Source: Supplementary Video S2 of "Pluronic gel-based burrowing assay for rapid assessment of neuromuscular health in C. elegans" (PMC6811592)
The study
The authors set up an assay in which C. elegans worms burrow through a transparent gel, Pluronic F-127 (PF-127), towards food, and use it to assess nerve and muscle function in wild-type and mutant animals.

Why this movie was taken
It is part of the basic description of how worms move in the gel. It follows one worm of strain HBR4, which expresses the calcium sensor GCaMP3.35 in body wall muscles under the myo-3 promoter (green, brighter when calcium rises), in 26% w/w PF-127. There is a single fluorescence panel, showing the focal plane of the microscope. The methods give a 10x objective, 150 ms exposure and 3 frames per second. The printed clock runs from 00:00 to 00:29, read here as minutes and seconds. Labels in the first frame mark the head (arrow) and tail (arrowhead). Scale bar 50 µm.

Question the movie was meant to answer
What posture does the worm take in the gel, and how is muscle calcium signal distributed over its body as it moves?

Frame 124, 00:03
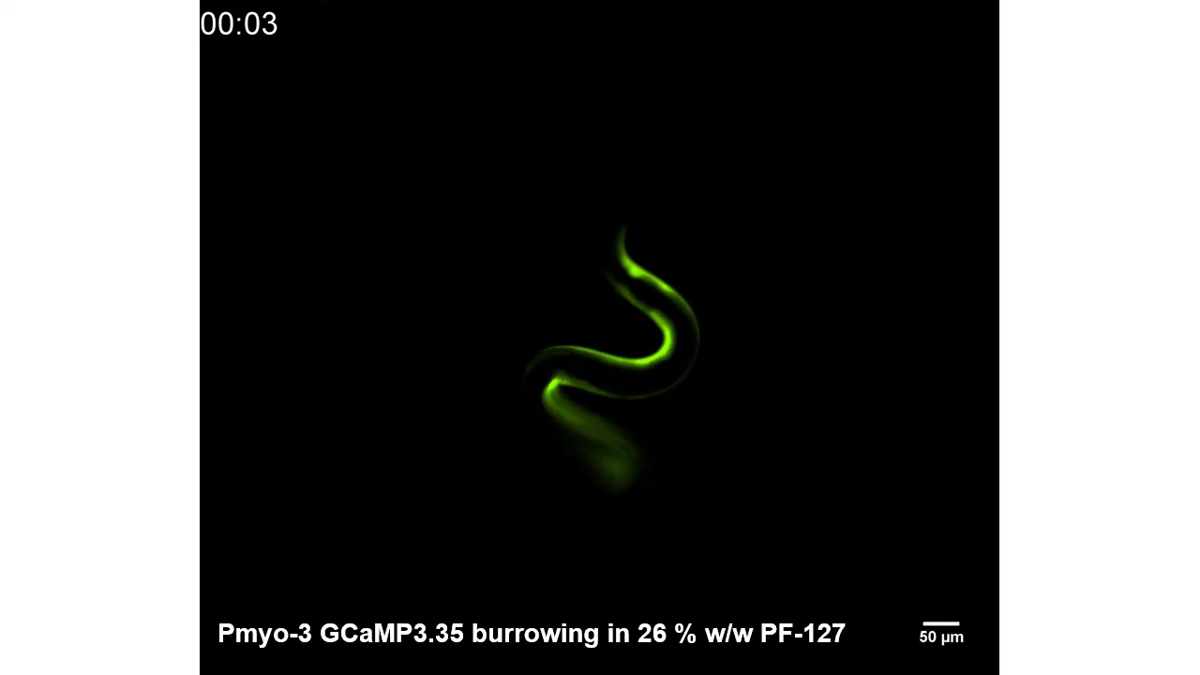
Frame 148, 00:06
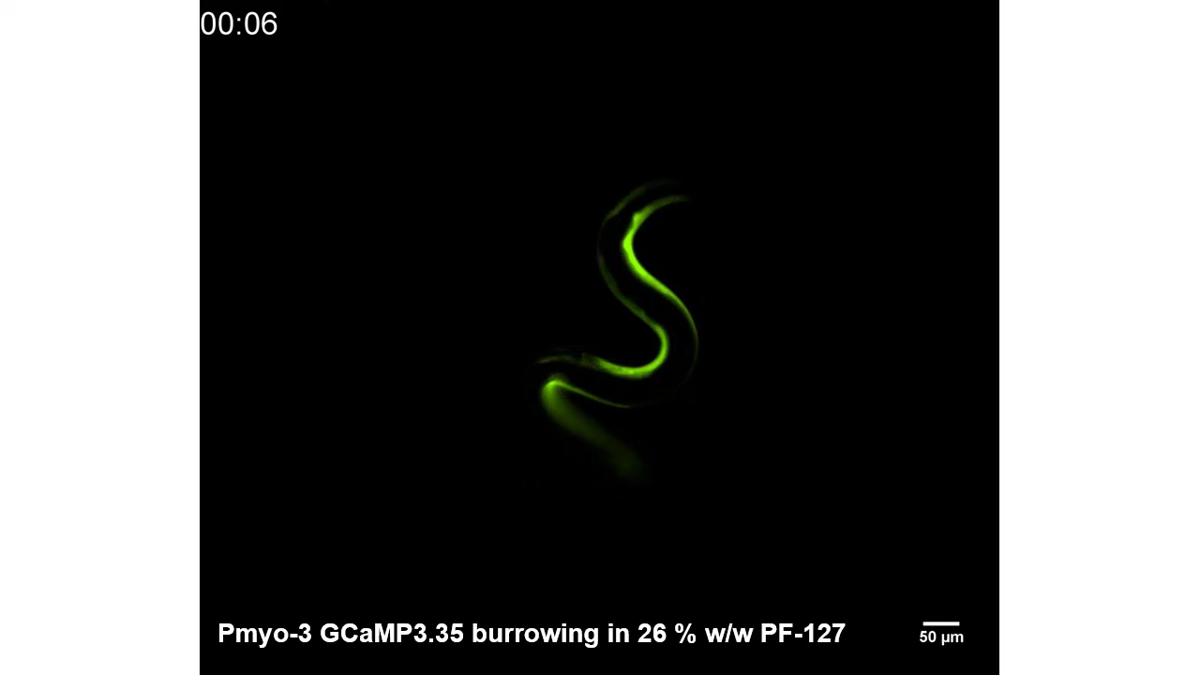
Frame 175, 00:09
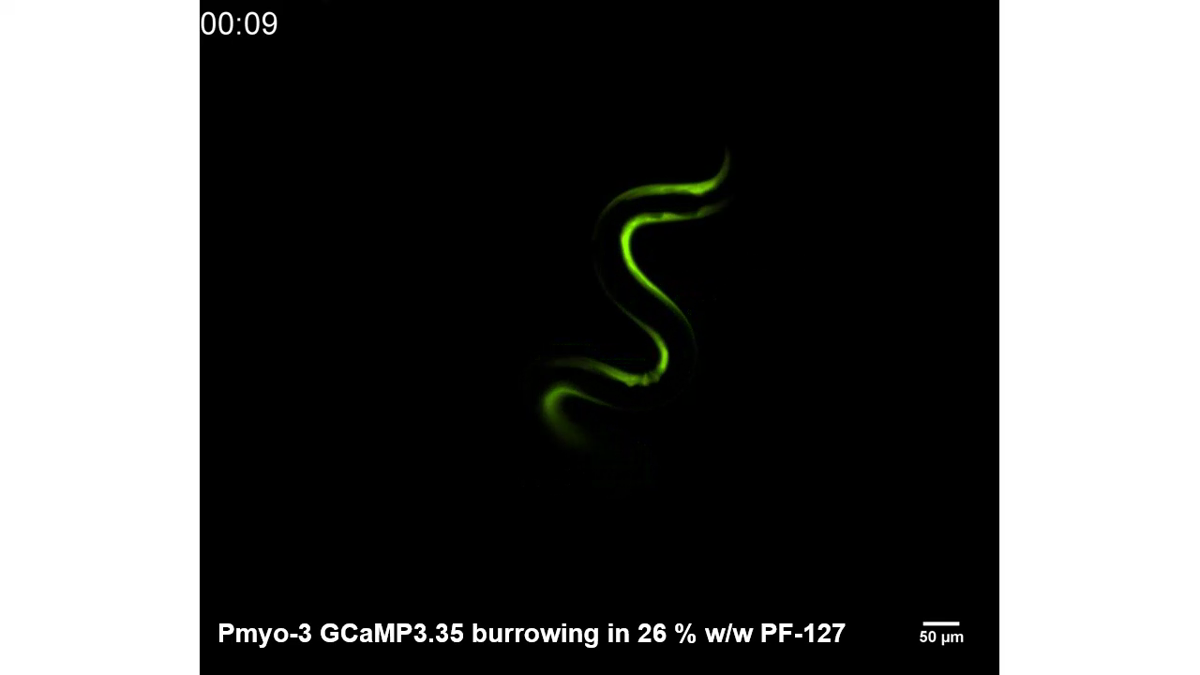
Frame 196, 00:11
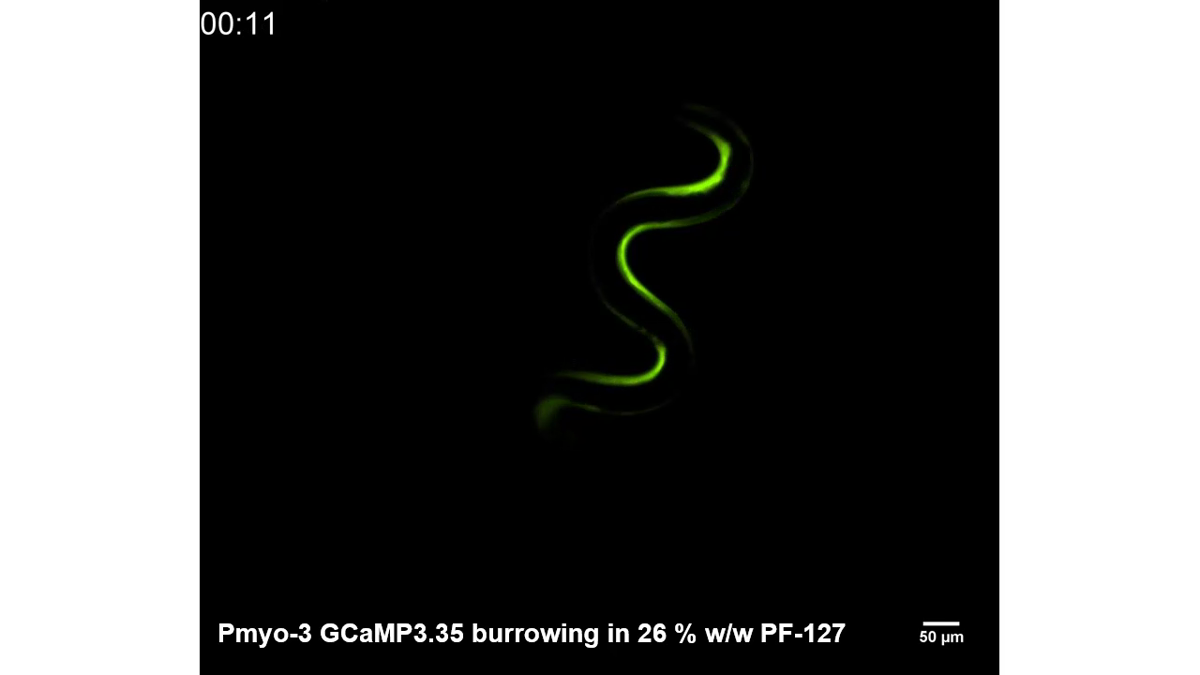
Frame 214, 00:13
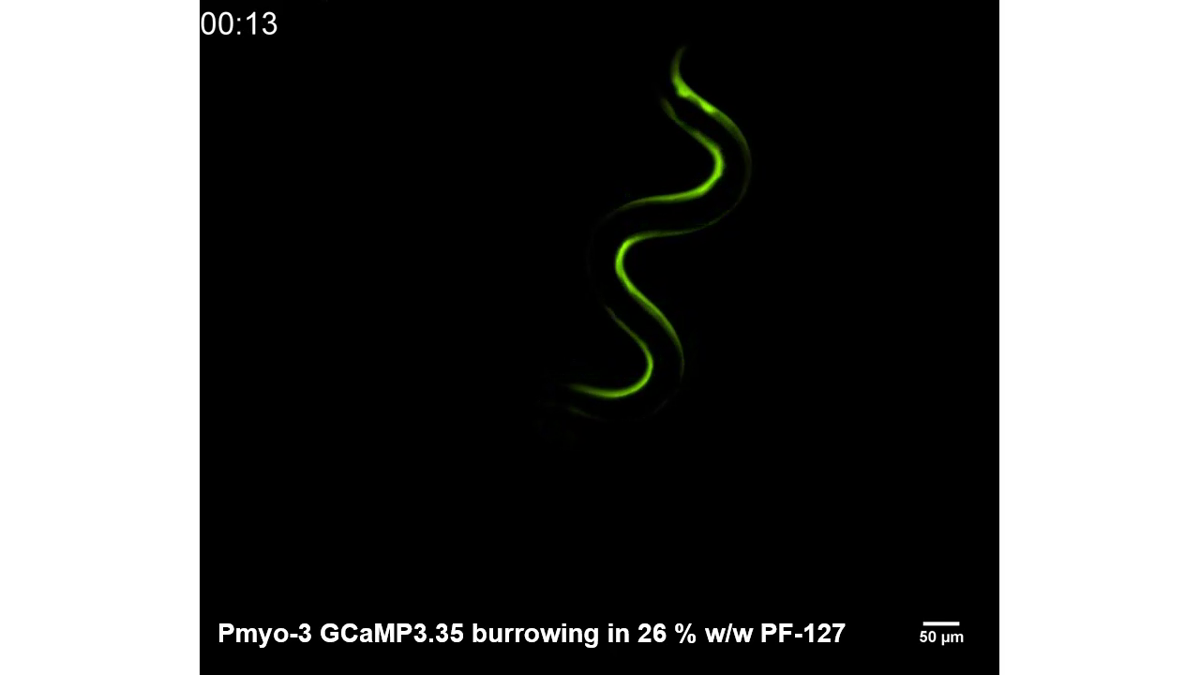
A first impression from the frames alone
The gel footholds seem to start slipping more after the out-of-plane rear is pulled into plane. Seen in frames: the first bend hardly moves in the field from about 00:01 to 00:06. The third bend then drifts tailward by roughly 60-70 µm between 00:09 and 00:17, faster in the later part. The fifth bend drifts roughly 50-60 µm between 00:21 and 00:26. These are rough readings from the contact sheets and exclude the large jumps at 00:18-00:19 and 00:27-00:29. The drift grows after the blurred rear disappears (about 00:13) and as the bends become shallower, yet the head still advances at a broadly similar rate. Inference: the rear bent in depth may have been an anchor. Once it was drawn through, the nearly planar body may push back into gel that yields, and must feed through its bends faster to keep the same progress. Gel softened by repeated shear, or slow stage motion, are rival explanations.

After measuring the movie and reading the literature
Burrowing worm slips more as bends flatten
In this one worm the body bends slide backwards through the gel faster as the movie goes on, while they also become shallower and longer; simple drag mechanics could account for much of this, but the movie cannot show the cause.

What cannot be tested here comes first. There are no beads or debris in view, so a slow stage or gel drift cannot be measured; depth is not imaged; and this is one worm over three cycles. Cause is therefore inference.

A worm in gel sends bends backwards along its body. If the gel holds, each bend stays where it was made and the body flows through it. Tailward sliding of bends is slip.

The observation holds. Tracking seven bends, mean drift was 2.6 µm/s at 3-10 s, 7.6 at 13-18 s and 9.8 at 19-27 s. The early figure averages unlike bends (2.6, 5.0, 0.1). Head progress stayed near 24-29 µm/s (hand-matched), as waves ran faster, 23 to 37 µm/s. Bends differ in speed at the same moment, so rigid stage motion is not everything, but a shared part is possible.

Over the same time bends became shallower: amplitude/wavelength 0.32, 0.21, 0.16. Shallow bends push less squarely against the gel and should slip more. Drag theory with one constant ratio predicts slip of 15, 20 and 25%; I measure 11, 21 and 27%, in order in 3 of 3 windows. From 13 s on, with the rear already in plane, slip still rises and the implied ratio does not change (9.7, 9.5). That later rise needs no anchor.

The onset is different and goes against shape alone. At 3-7 s slip is 8% and at 7-10 s 26%, at the same bend shape. The jump is one bend: the rearmost, where the body leaves the plane, goes from 0.4 to 7.6 µm/s while its neighbour stays at 4.2-4.4. This leaves room for a local hold by the rear, but at 1 of 7 bends, let go some 5 s before the blur is gone, and without its neighbour speeding up. Shape and time are also almost inseparable (rho -0.97); with time removed, shape and drift are unrelated across 8 bend-windows (rho -0.21, p 0.61). The share due to bend ageing depends on the segments used, and drift at ages 1-4 s does not rise steadily.

The paper reports the 3D start, speed and frequency, and I found no slip measure in what I read or viewed. Dependence of slip on wave shape is established in sand swimmers and snakes; C. elegans slips little on agar and much in liquid. What is left is one worm's slip in Pluronic. I put shape at 45% and the anchor at 20%. Video S1 cannot test either.

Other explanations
1. Out-of-plane rear as an anchor, about 20%. For: bend A, where the body leaves the plane, is still for 7 s while B just ahead moves about 4 µm/s, then A lets go with no change in bend shape. Against: A lets go about 5 s before the blur is gone; the blurred area falls smoothly from 5,700 to 1,500 px by 7 s and about 100 px by 13 s; B does not speed up when A does; slip goes on rising after the rear is in plane (0.21 to 0.27). Any hold is therefore local to one bend (1 of 7) and does not explain the later rise. A is also partly blurred, so its apex is less sure.
2. Bend ageing: older bends flatten, stretch and move tailward, about 15% as main cause. For: D and E outpace F and G, B outpaces E; age dominates in a check. Against: age is not significant; F and G exceed B and C of the early window.
3. Stage motion or drift of the whole gel, about 15% as main cause of the rise. For: the stage was clearly moved near 18 and 28 s; no fixed mark is visible. Against: bends differ at the same moment (A -0.9±0.4 v B 4.4±0.8 at 5-7.5 s; E 12.7±1.8 v F 6.4±0.9 at 21.5-24 s), so rigid motion cannot be all of it; a common part remains possible.
4. Gel softened by shear, about 5%. For: implied K falls from 13.8 to 9.5. Against: almost all of that fall is before 13 s; not directly testable.

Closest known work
Nearest: PMC3531286 (opened): sand-swimming lizard; wave efficiency (forward speed / wave speed) predicted from body wave shape by resistive force theory. Same measure and principle; animal and medium differ. Left as new here: only a slip figure for one C. elegans in 26% Pluronic, rising within one run.
PMC7314545 (opened): snakes on sand; slip emerges from wave shape and substrate stress, and theory fails where ground is re-used. Covers the softening rival; animal and substrate differ.
PMC2430527 (opened): C. elegans crawls on agar with little slip, swims with much, posts reduce it. Same animal; no bend-depth series.
PMC3391229 (opened): C. elegans on agar modelled as slip-free, with small slips noted. Same animal; no test of slip against shape.
PMC4277086 (opened): C. elegans muscle calcium in crawling and swimming; no slip measure in the passages found.
In ten searches I found no measure of slip in Pluronic or link to out-of-plane posture; this is not proof of absence.

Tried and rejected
Automatic centrelines cut corners at bends and were not used. The first head-tip script caught the letterbox edge and was rerun. Two-second slopes include wild values for new bends (-11.6, -6.5), replaced by Theil-Sen by age, where B at age 10-13 s (-0.7 [-4.8, 2.9]) and C at age 1-4 s stay unresolved. The first shape fit omitted bend A and mixed 11-13 s (rear still blurred) into the middle window; redone with A and a 13.2 s start. Splitting the early window at 7 s broke the shape fit, so I lowered it from my first estimate of 65% to 45%. The beaded gap in one muscle row was not tracked. Stage-jump frames were excluded.

